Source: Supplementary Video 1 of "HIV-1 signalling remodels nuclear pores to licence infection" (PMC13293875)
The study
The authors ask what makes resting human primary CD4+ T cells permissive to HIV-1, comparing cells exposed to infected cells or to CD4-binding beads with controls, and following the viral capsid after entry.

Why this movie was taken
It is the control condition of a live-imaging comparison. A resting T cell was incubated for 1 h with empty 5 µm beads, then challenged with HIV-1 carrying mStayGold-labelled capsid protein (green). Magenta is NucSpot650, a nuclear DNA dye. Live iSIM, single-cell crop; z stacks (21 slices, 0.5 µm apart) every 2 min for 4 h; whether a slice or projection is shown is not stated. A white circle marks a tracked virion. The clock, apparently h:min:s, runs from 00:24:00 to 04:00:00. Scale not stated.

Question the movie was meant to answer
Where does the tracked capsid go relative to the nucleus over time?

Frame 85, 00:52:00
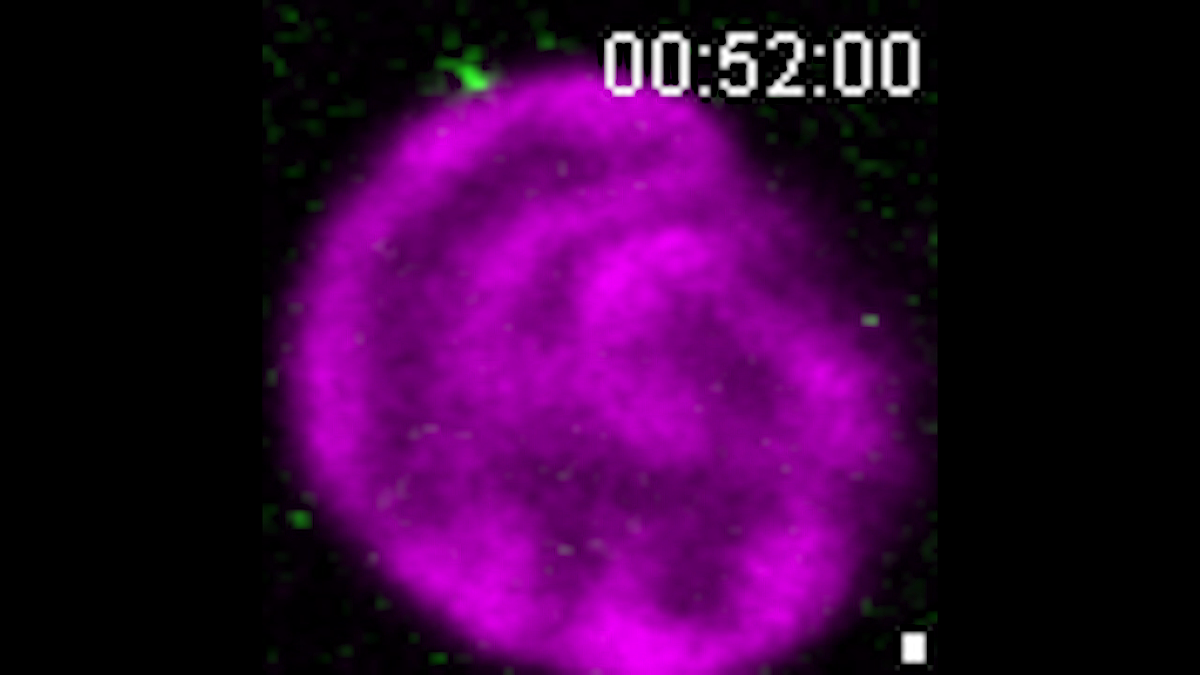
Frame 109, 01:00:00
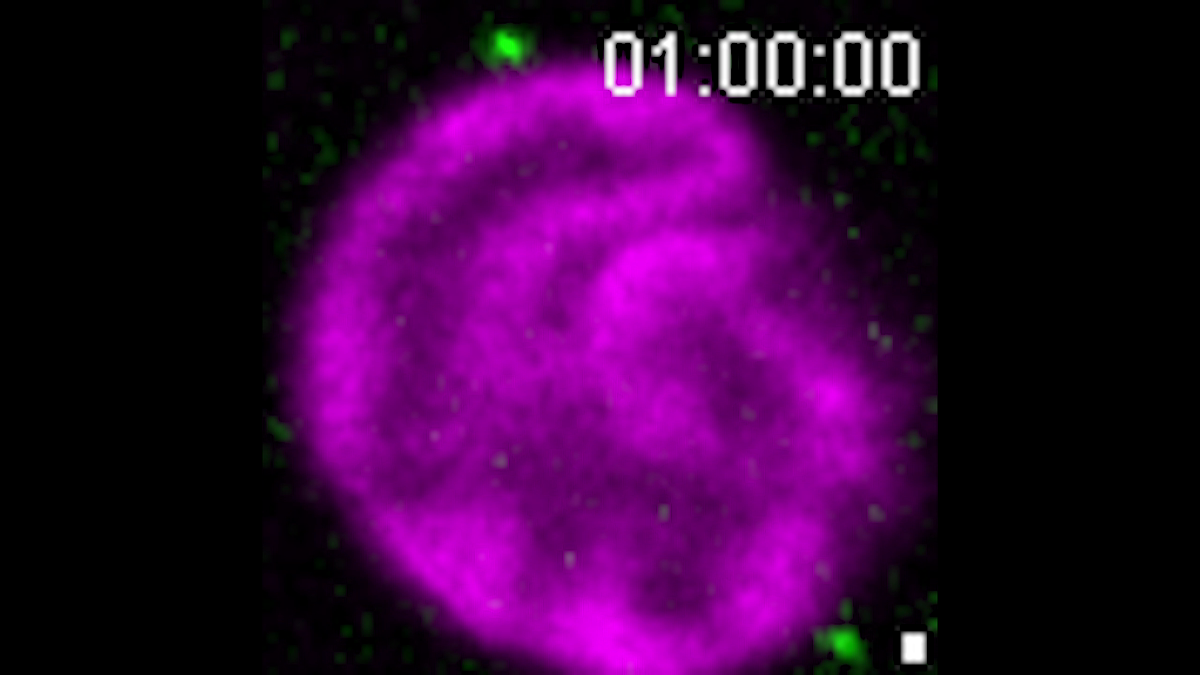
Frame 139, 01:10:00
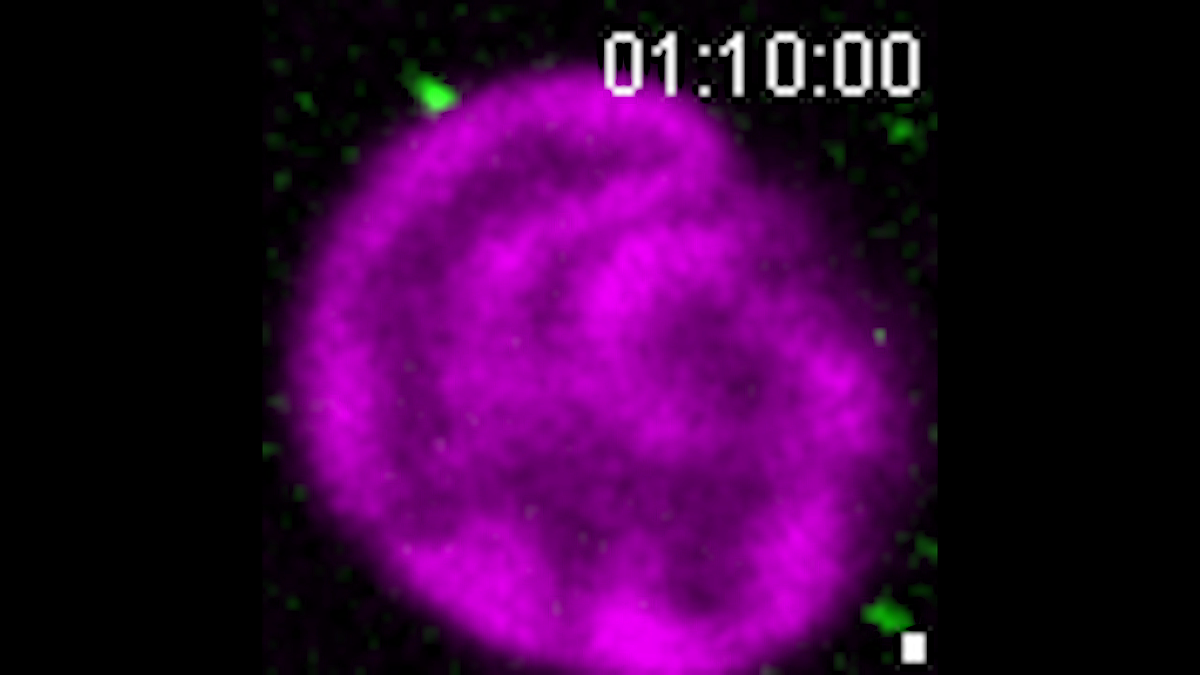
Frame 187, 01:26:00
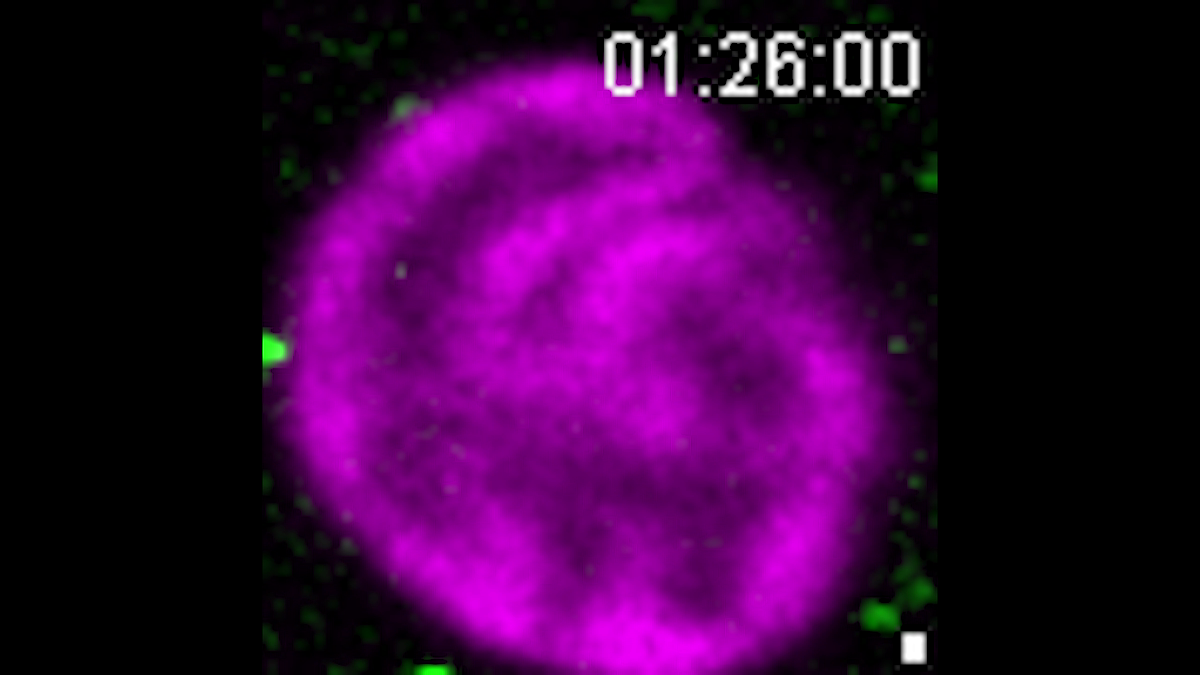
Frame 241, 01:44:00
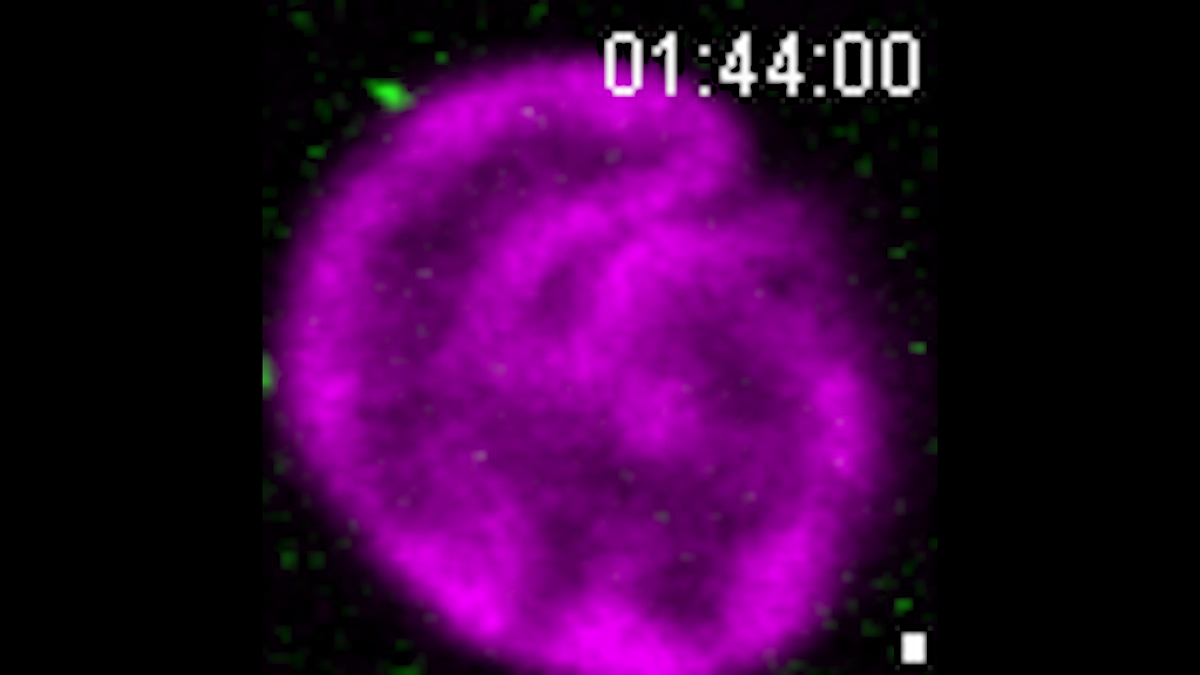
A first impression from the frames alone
The virion is usually dim when it appears to touch the nucleus and bright when it stands off. Seen: in the sampled frames, label is hazy where it overlaps the chromatin edge (0:48, 1:18, 1:26, 1:32, and 1:56-2:14) and compact and bright where a gap is visible (1:00, 1:24, 1:38, 1:44, 2:20). The clear exception is 1:10, when it is bright and abutting. The notes treat fading and contact separately; together they suggest one cause. Inference: a particle sliding over the curved top or bottom of a nearly spherical cell would leave focus and project inward over the rim at the same time. The apparent contacts, including the twenty-minute one, would then be depth movement over the surface, not capsid docking. A real alternative is reversible docking with partial loss of capsid label, but its repeated recovery makes that less likely. The colour overlay may also make the label look paler over chromatin.

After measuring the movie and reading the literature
Virus particle dims when it nears the nucleus
From 1:24 to 2:34, one HIV particle in one control T cell was dim in 14 of 15 frames when close to the nucleus and in 5 of 21 when about 0.1 µm further off; its blur suggests that it was partly leaving the focal plane, but its depth cannot be measured from this movie.

The decisive measurement, the particle's depth, cannot be made from this file. What follows concerns one particle in one control T cell.

A capsid-labelled HIV-1 particle hovers at the nuclear rim. The first reader saw it hazy when touching and bright when apart, and proposed that it slid out of focus over a curved surface.

The contrast is real for part of the movie. From 1:24 to 2:34, 14 of 15 near frames are dim against 5 of 21 stand-off frames; light and gap correlate (rho 0.73). It is mostly one long switch: from 1:52 to 2:16 the particle is about half as bright and roughly 0.1 µm closer, then recovers. That distance is below the stated resolution. Pasted test spots and a camera hot pixel argue against a measurement or overlay error.

The rule does not hold elsewhere. From 0:46 to 1:12 only 2 of 9 near frames are dim. From 2:36 onward the particle is never near, yet 23 of 43 frames are dim. At 1:18, listed as a contact, nothing is measurable. In the Env-bead movie the tracked particle stays bright at the rim for about 45 minutes, so the link to contact repeats in 0 of 1 movies.

Partial loss of focus is the best explanation of the long dim episode. Scaled copies of the bright particle placed in the same dim frames give a halo-to-core ratio of 0.70; the real dim particle gives 0.88, reached in 0 of 150 simulations. It is spread out, not merely fainter. Against this, its FWHM hardly changes, the shorter dim episode and the Env-bead dips show no clear extra halo, and motion or a neighbouring source could also spread light. The equatorial-sphere geometry predicts several-fold steeper dimming than measured, so a true approach, an off-equator slice or a slab view remain open. Seen: brightness, gap and blur. Untested: depth, true contact, mechanism.

The paper checks:06 docking and 2:34 dissociation and shows 2:06 in Fig. 2k. I find recovery and stand-off from 2:18. The authors report 3D tracking, so this does not overturn their score; no figure I viewed plots brightness or depth.

Burdick 2017 already describes reversible envelope association and displays the slices around the tracked particle. What remains is a caution about reading contact from this movie, not evidence of new capsid biology.

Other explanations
1. True approach to the rim, possibly docking, accompanied by a focus change: about 40%, overlapping the 70%. For: the slope is too shallow for pure equatorial projection; small gap for 24 min; the authors state 3D manual tracking after xyz drift correction. Against: docking alone explains neither the halved light nor the extra halo. Untested without z.

2. Reversible loss, quenching or shielding of capsid label on contact: about 6%. For: 14 of 15 near frames dim at 1:24-2:34. Against: only 2 of 9 near frames dim earlier; bright contact in the Env-bead movie; recovery; extra halo.

3. Display processing or colour overlay as the cause: under 8%. Against: a hot pixel carried across the nucleus keeps its green value (mean maximum 130, 139, 131 at low, medium, high magenta; rho -0.04); the outer half of the spot gives the same result; clipping lowers halo, whereas halo rose. For a small contribution: green noise is about tenfold lower over chromatin, and channels were rolling-ball subtracted and autothresholded.

4. Cell or stage movement changing the slice: a possible contributor. Hot pixels show a lateral shift of about 50 px over 2:14-2:22, beginning with the recovery; but over 0:46-2:34 step size is unrelated to change in light (rho -0.04).

5. A different particle after 1:22: about 20%. It would leave 1:24-2:34 unchanged but remove the early bright contacts as counter-examples for this particle.

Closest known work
NEAREST, OPENED by passages: PMC5578721 (Burdick 2017). Same: reversible nuclear-envelope association is usual (171 of 194 complexes stayed 20 min or less); axial movement was handled by 3D tracking and by displaying the slice containing the particle, or that slice and its neighbours; CA signal on envelope-associated complexes did not fall between 1 and 3 h and was 2.5-fold lower only in the nucleus. Differs: HeLa, A3F or integrase label, no within-particle brightness-versus-gap measurement.
What is left as new: only this one particle's measured coupling of brightness and gap over 70 min, which is most simply a caution about focus.
Opened by passages: PMC13345633: GFP-CA cores stably docked over 15 min in HeLa, with an inhibitor and content marker; no reversible CA dimming in the passages read. Source paper PMC13293875: reports dock and release of this particle, not its brightness.
Not opened (search results only): PMC10832047, PMC7693591, PMC4913920, on capsid label loss as uncoating.

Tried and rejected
First automatic track followed noise at 0:40-0:54; its weak correlations (rho 0.0-0.3) were discarded and tracking reseeded. Nuclear texture as a sign of general focus change: two leading components weakly related to light (rho 0.31, p=0.07; 0.41, p=0.013), but their changes are not. Lateral cell steps: no overall relation. Equatorial-sphere geometry: slope several-fold too shallow. Overlay and clipping: rejected as main cause. A first version of the blur simulation returned no output and was rerun in lighter form. The source paper was opened alongside the pixel work rather than strictly after it.

